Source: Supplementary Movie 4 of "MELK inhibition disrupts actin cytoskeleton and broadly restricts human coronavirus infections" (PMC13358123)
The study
The authors ask whether MELK matters for infection by several human coronaviruses. They use the MELK inhibitor OTSSP167 and reduced MELK expression, and examine the actin cytoskeleton in human Huh7 cells.

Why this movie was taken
It is a vehicle control (DMSO, no inhibitor). Live, uninfected-assay Huh7 cells were labelled with SiR-actin, a fluorogenic probe for F-actin, and filmed by confocal microscopy (63x). This is not the raw fluorescence: it is a software reconstruction (arivis Vision 4D) of a magnified region, inset 1, on a white background, single panel. Lines are traced filamentous structures. The paper does not explain the colours or the spheres; colours probably separate individual traced objects, so they are not different markers. The methods give one image every 2 min for 3 h, while the results text mentions 4 h. No clock or scale bar is visible in the two frames checked.

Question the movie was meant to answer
In a control cell, how do the number, length and arrangement of traced actin filaments in this small region behave over time?

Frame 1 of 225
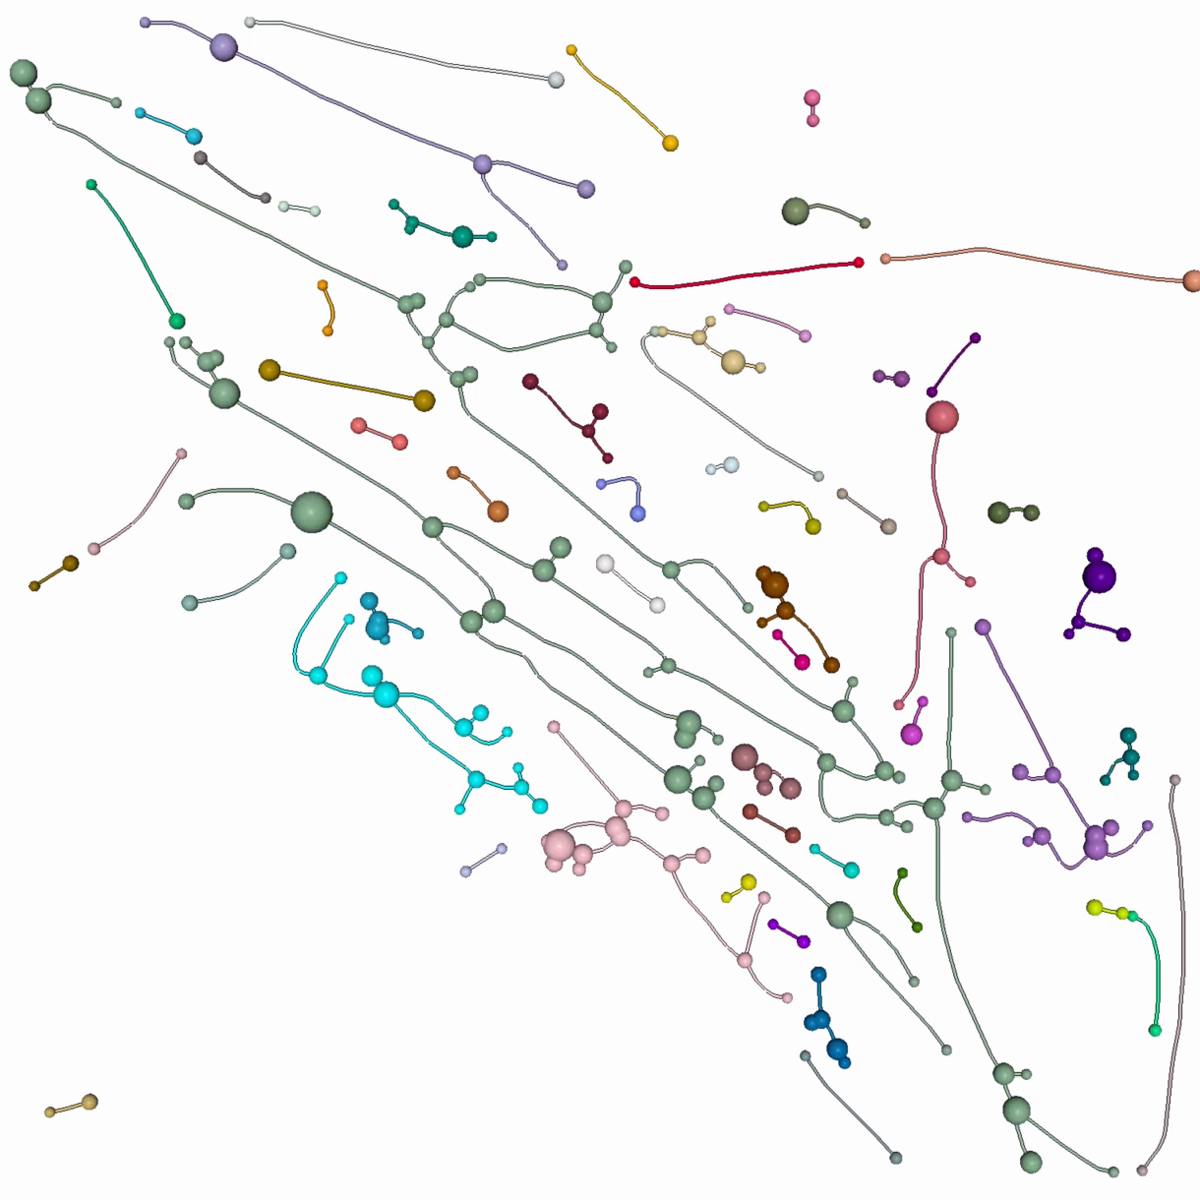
This Huh7 liver-derived cell maintains its shape with an F-actin cytoskeleton whose filaments are each about 7 nm thick, too fine for this microscope to separate, so each traced line is most likely a bundle. In cells generally, actin adds mainly at barbed ends and is lost from pointed ends, while crosslinkers such as α-actinin hold bundles together and myosin II tensions them; cofilin severs older filaments. Bundles can therefore persist while their subunits turn over. SiR-actin derives from jasplakinolide and can itself stabilise F-actin (PMC12684325), though a matched vehicle control would share that bias.

The paper's fluorescence movies of this field place the region, about 28 µm wide, at one corner of a brightly labelled cell. On the far side lie a cell-free gap and a dimmer neighbouring cell, so not every traced fibre belongs to one cell. Along its border the bright cell has a polarised array of long, nearly parallel bundles, joined into one large traced object, as expected of stress fibres under shared tension. Their thick outer ends suggest adhesion sites, but no adhesion marker is present. Steeper bundles form an inner flank toward the cell body. The array is dense enough that the tracing draws several lines through one bright band, and many short pieces may be fragments of dim fibres. Spheres mark ends and branch points, but their size has no stated meaning. One frame cannot show turnover.

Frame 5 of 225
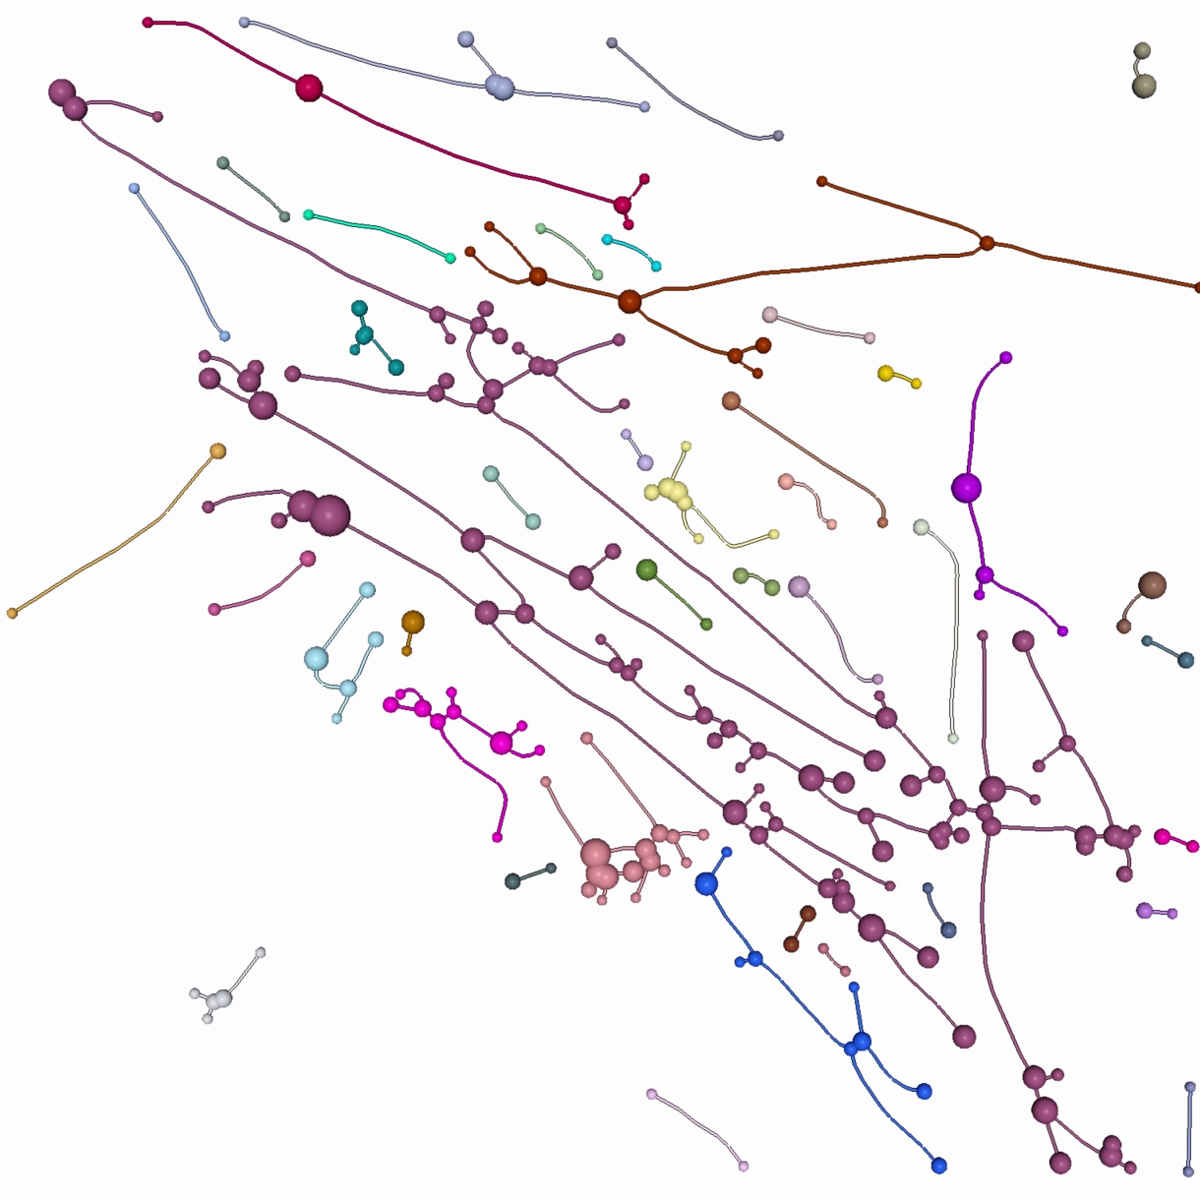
The cell keeps its main stress-fibre array while the traced links around it are redrawn. The long parallel bundles and the steep flank bundle hold their spacing and angles, and the array shifts toward that flank. Every other cell in the surrounding field shifts the same way, by about 0.6 µm in these 3 min, so this is sample drift and not migration, flow or fibre growth. The unchanged form fits crosslinked bundles under tension, which can exchange subunits without losing their shape.

Connections change more. One inner bundle, which had ended midway, now continues to the flank junction, while its neighbour has lost its traced link there. The flank bundles beyond that junction have also joined the network. In the fluorescence of the same region these inner bundles run as close neighbours into one bright junction throughout, so the tracing is bridging and breaking a crowded signal rather than following mergers. A link to the uppermost long bundle was lost and regained, which points the same way.

Few short pieces can be matched with confidence, so their apparent turnover does not yet demonstrate actin assembly or severing.

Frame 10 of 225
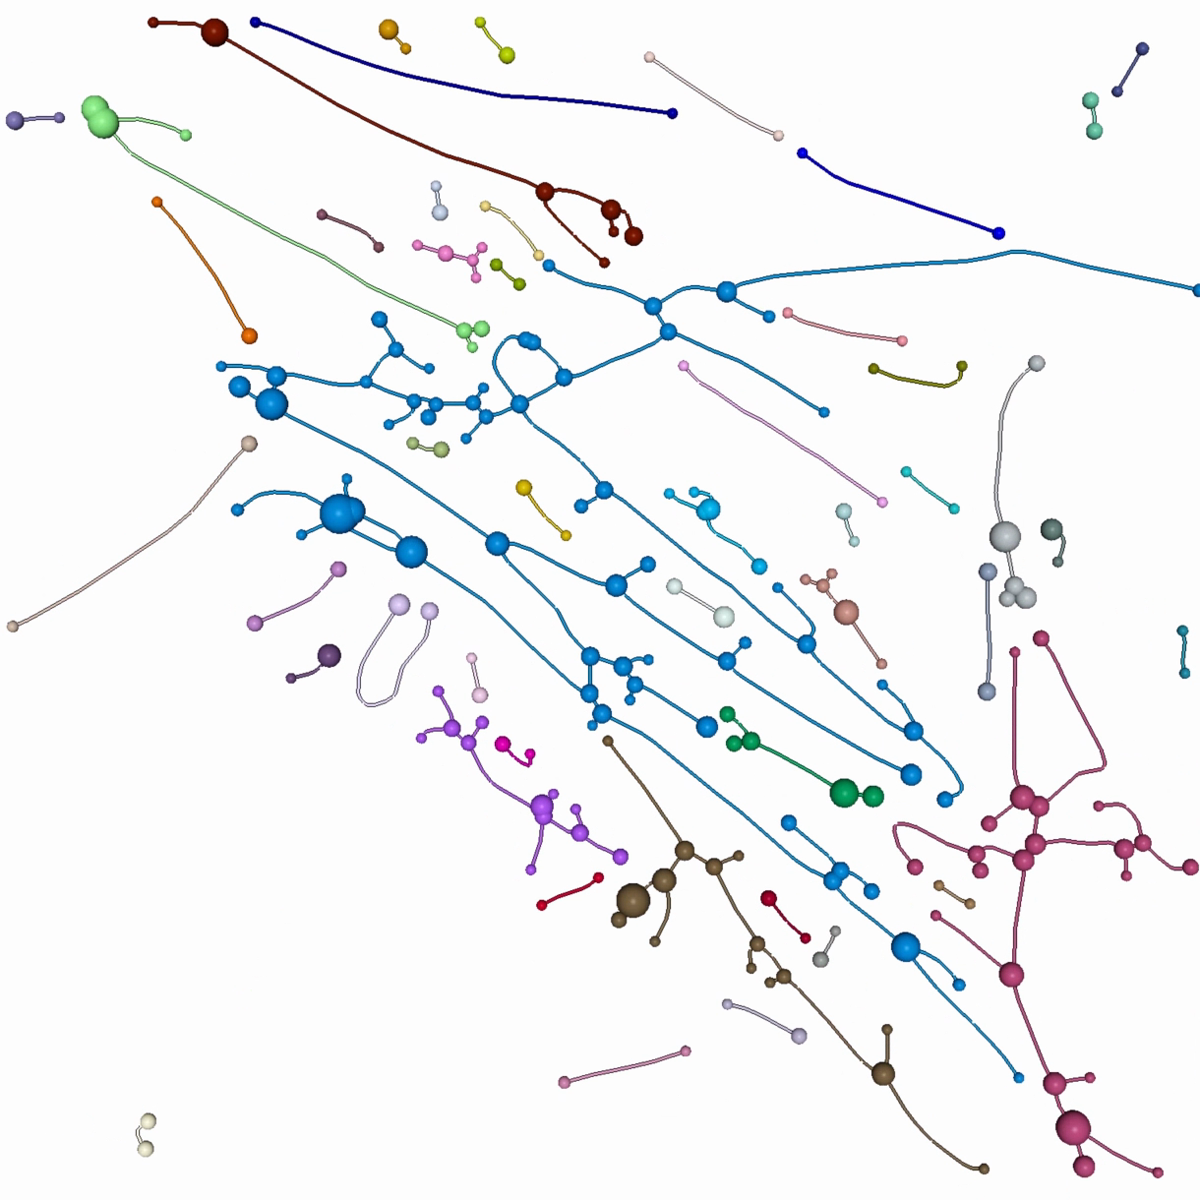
The cell's stress-fibre array keeps its form, although its traced coupling to the steep flank bundles is gone. The lower inner bundle that had just reached the flank junction first shortens, then splits, leaving an isolated middle piece. In the fluorescence of the same region the thick bundles still converge on the flank junction without a gap, so the array remains physically coupled and the tracing has failed within a dense, nearly saturated band. Severing is not needed to explain the loss, and neither side recoils as a cut, tensed fibre should. The array and flank keep moving together with the rest of the field, about 0.7 µm in these 4 min, as sample drift.

The neighbouring bundle above breaks and is traced whole again within minutes, which is fast for real disassembly and repair. Elsewhere, two in-line pieces below the array become one, the crosswise network joins the array and the uppermost bundle drops out. The number of objects and their lengths thus depend heavily on small gaps, whereas bundle direction and spacing are the steadier features of this control cell.

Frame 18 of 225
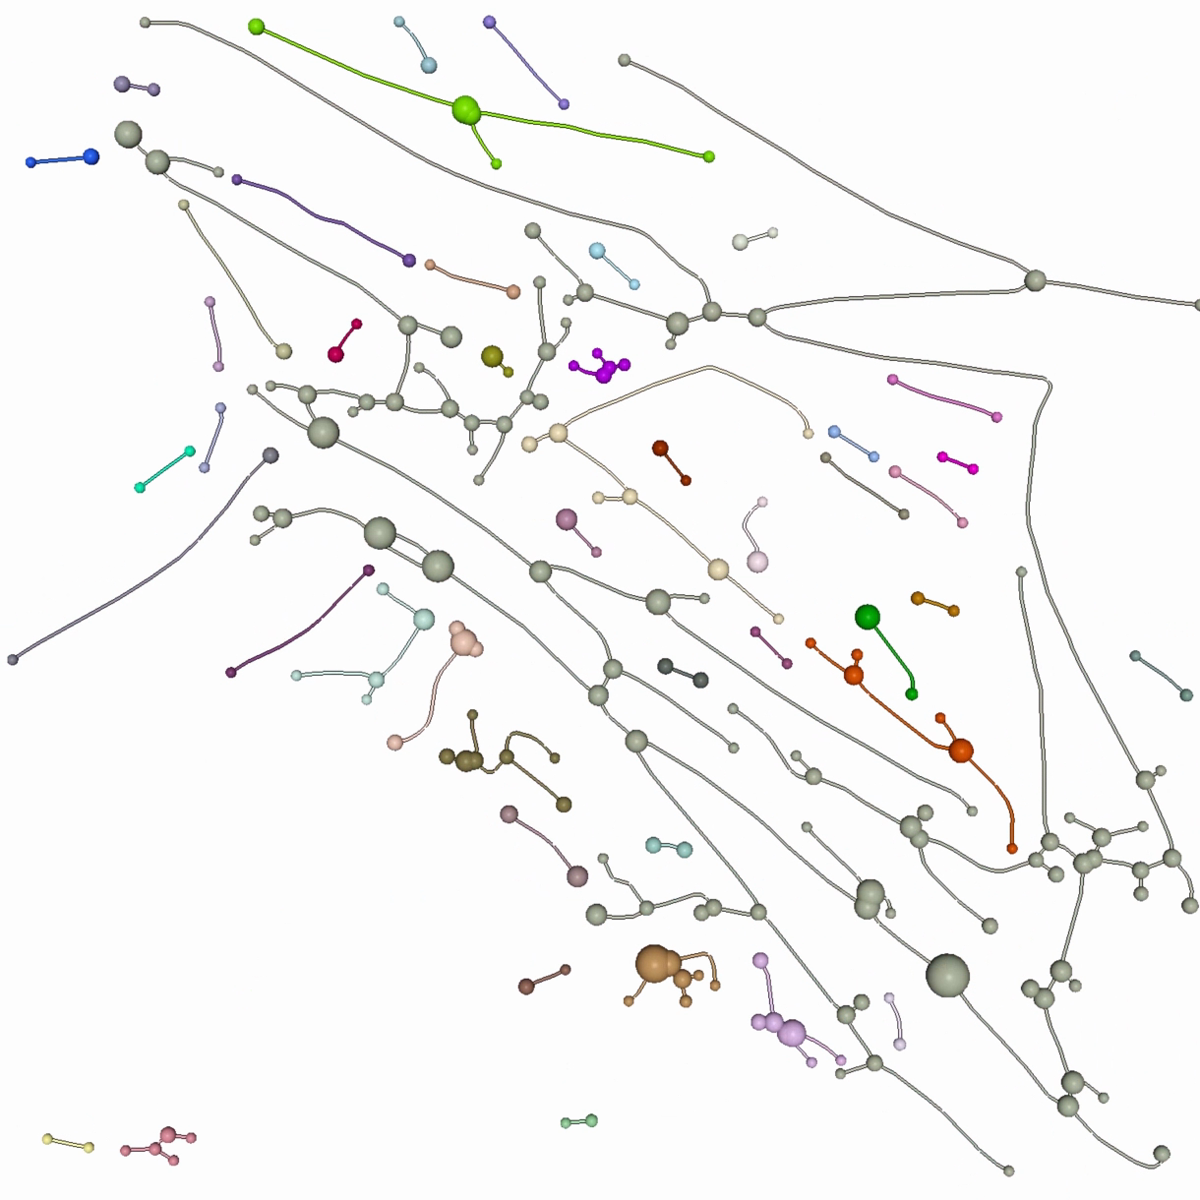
The cell's flank is now traced as a longer, more continuous actin system, while the central stress-fibre array keeps its form. Short flank pieces give way to two long, steep bundles that persist through the interval and spread apart toward their lower ends. The fluorescence of the same region shows a steep bundle already running unbroken from its upper end to the flank junction at the start, with a fainter partner beside it. The tracing has therefore caught up with existing bundles; no new assembly is needed.

The traced coupling to the flank also returns. The isolated middle piece now reaches the flank, though by a changing route, and the lowest main bundle meets the flank farther down. That bundle's end has advanced about as far as the whole array, so the contact need not mean growth.

In-line pieces of an upper bundle become continuous, and the fibre below the array attaches to it, while one inner bundle splits off. The single large network therefore shows more traced connections, not more F-actin. The shared shift toward the flank continues at about 0.9 µm in 6 min and is still sample drift, since all cells in the field share it.

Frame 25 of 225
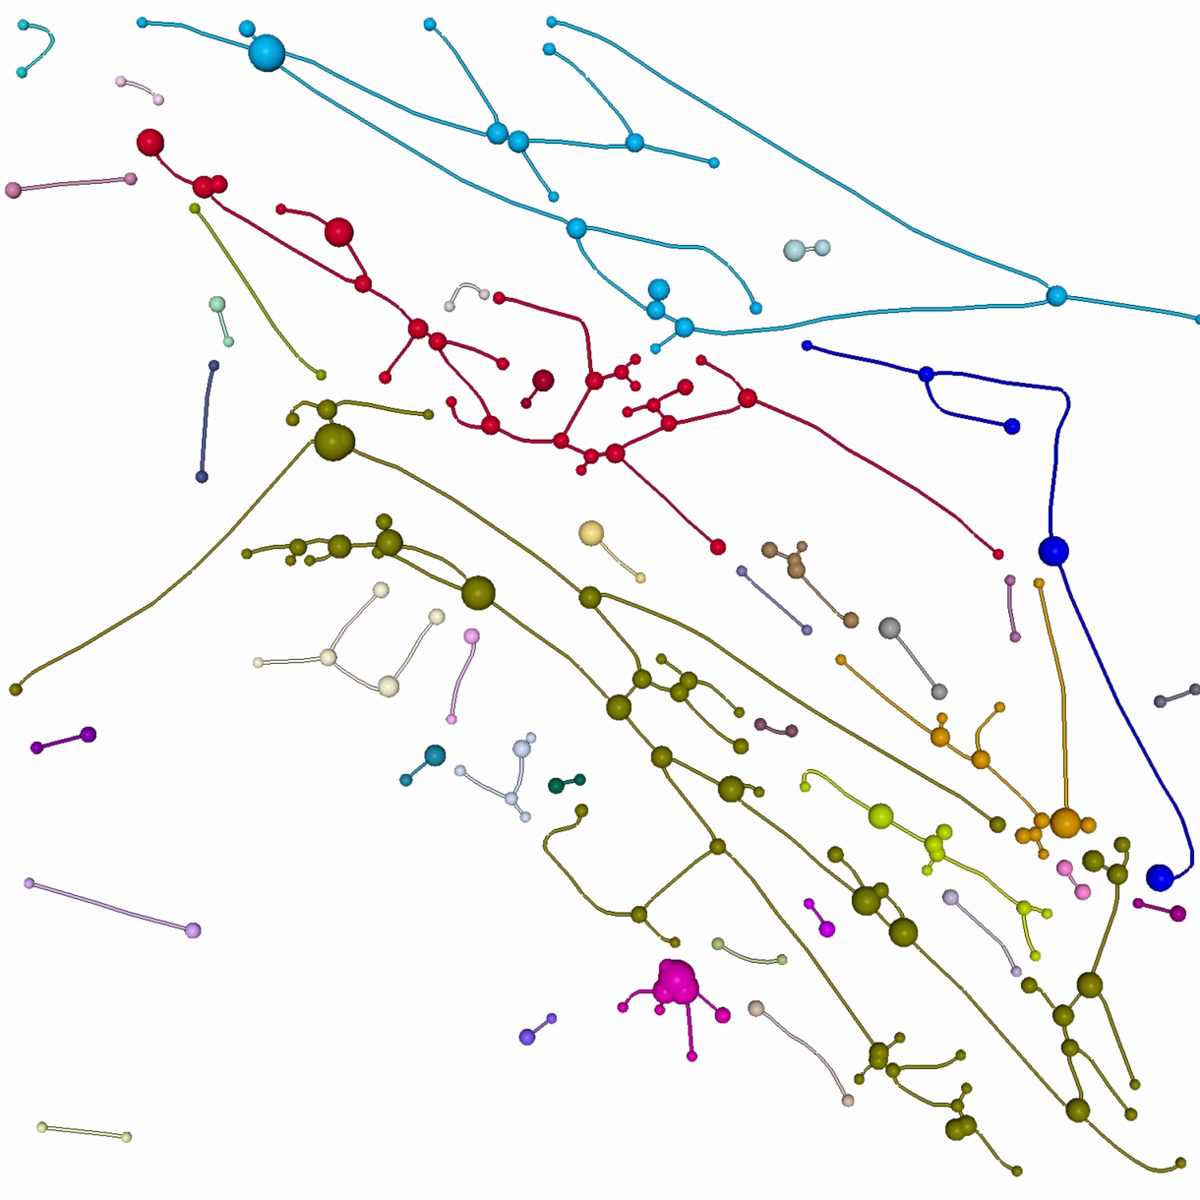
The cell keeps its stress fibres in place, and one attachment to the flank looks durable. The lowest main bundle stays joined to the lower flank throughout, and its fluorescence forms an unbroken fork there. The middle piece loses its traced route to the flank and the inner bundle above touches it only transiently, but the fluorescence of both still runs into the junction, so these losses lie in the tracing. The last break-up of the large network likewise reflects a few gaps, including one between the outer flank bundle and the upper fibres, with no recoil to suggest tension failure.

Near the top, the separate upper fibre joins the long bundle below it, and two steep pieces extend to meet it. These links last, which favours real bundle contact, though brighter SiR-actin or better focus remains possible.

Two forks in the central array advance steadily along their bundles, farther than the flank shifts. Crosslinkers may be zipping neighbouring bundles together, but the tracing's choice of branch point within a broad bright band could produce the same slide.

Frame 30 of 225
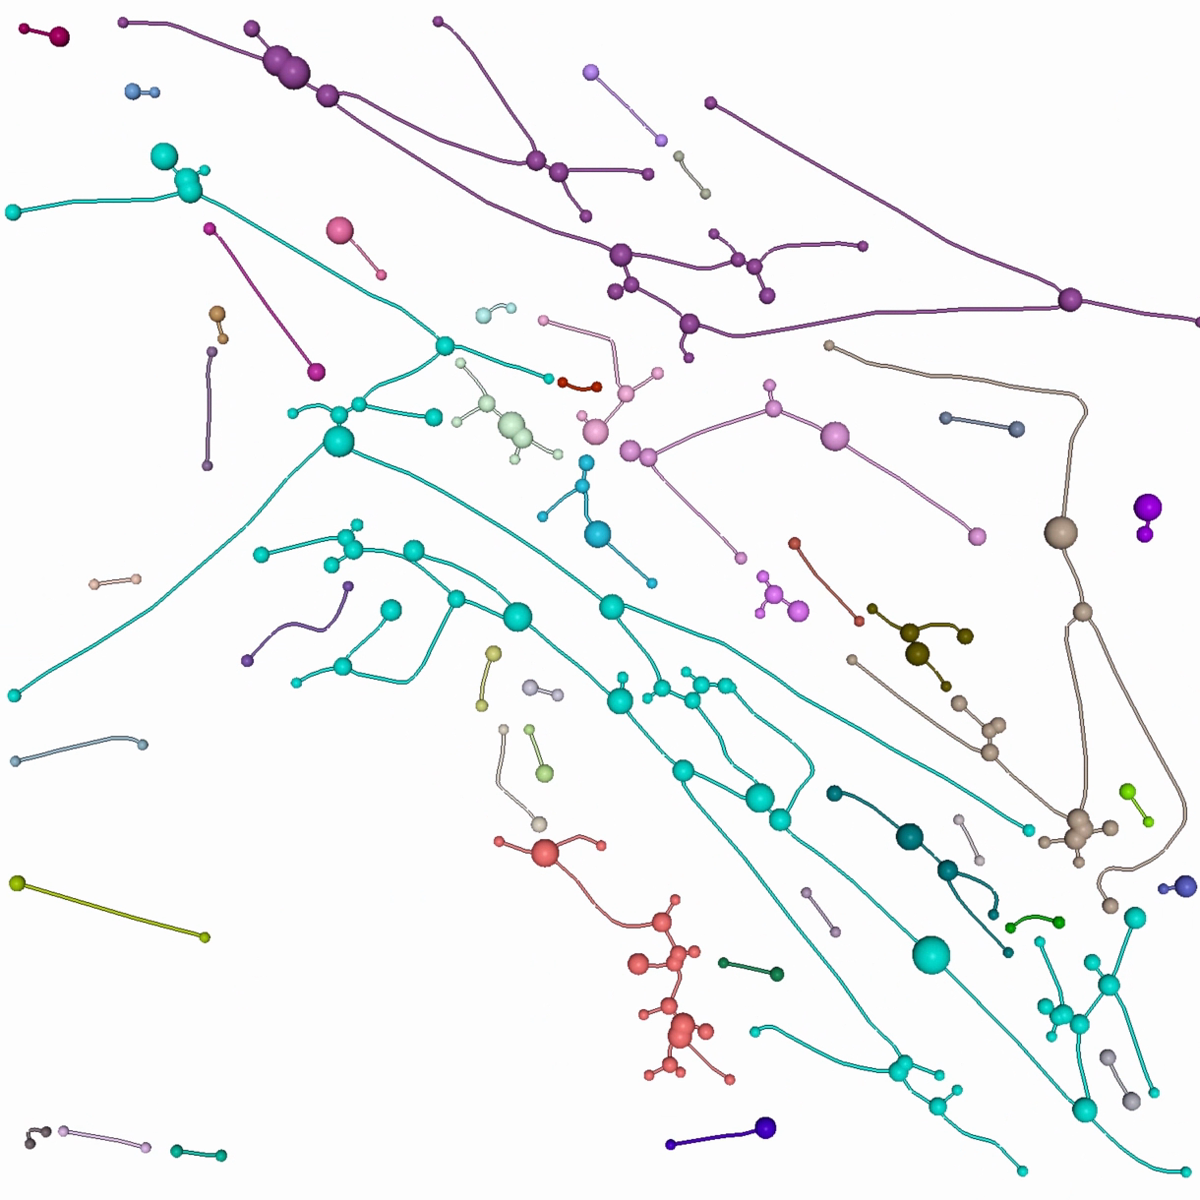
The cell is remodelling its stress-fibre array unevenly, so rigid sample drift alone no longer explains the motion. Forks in the upper bundles move steadily toward the flank by roughly three times as much as the flank junctions do, and the two central forks keep advancing, while fibres on the far side barely move. Crosslinker zipping or myosin-driven flow along tensed bundles could do this, though the tracing may still shift a branch point.

The uppermost long bundle shortens progressively from its free end while its flank junction holds. Disassembly, or that end dimming or leaving focus, would look alike. One of the two steep pieces I called lastingly attached has come loose, so that link was less durable than I said.

On the flank, the two steep bundles now share a junction at their upper ends that persists, consistent with real contact. The middle piece's link to the lower flank returns and is lost again, and the crosswise network fragments without recoil, most likely through trace gaps.

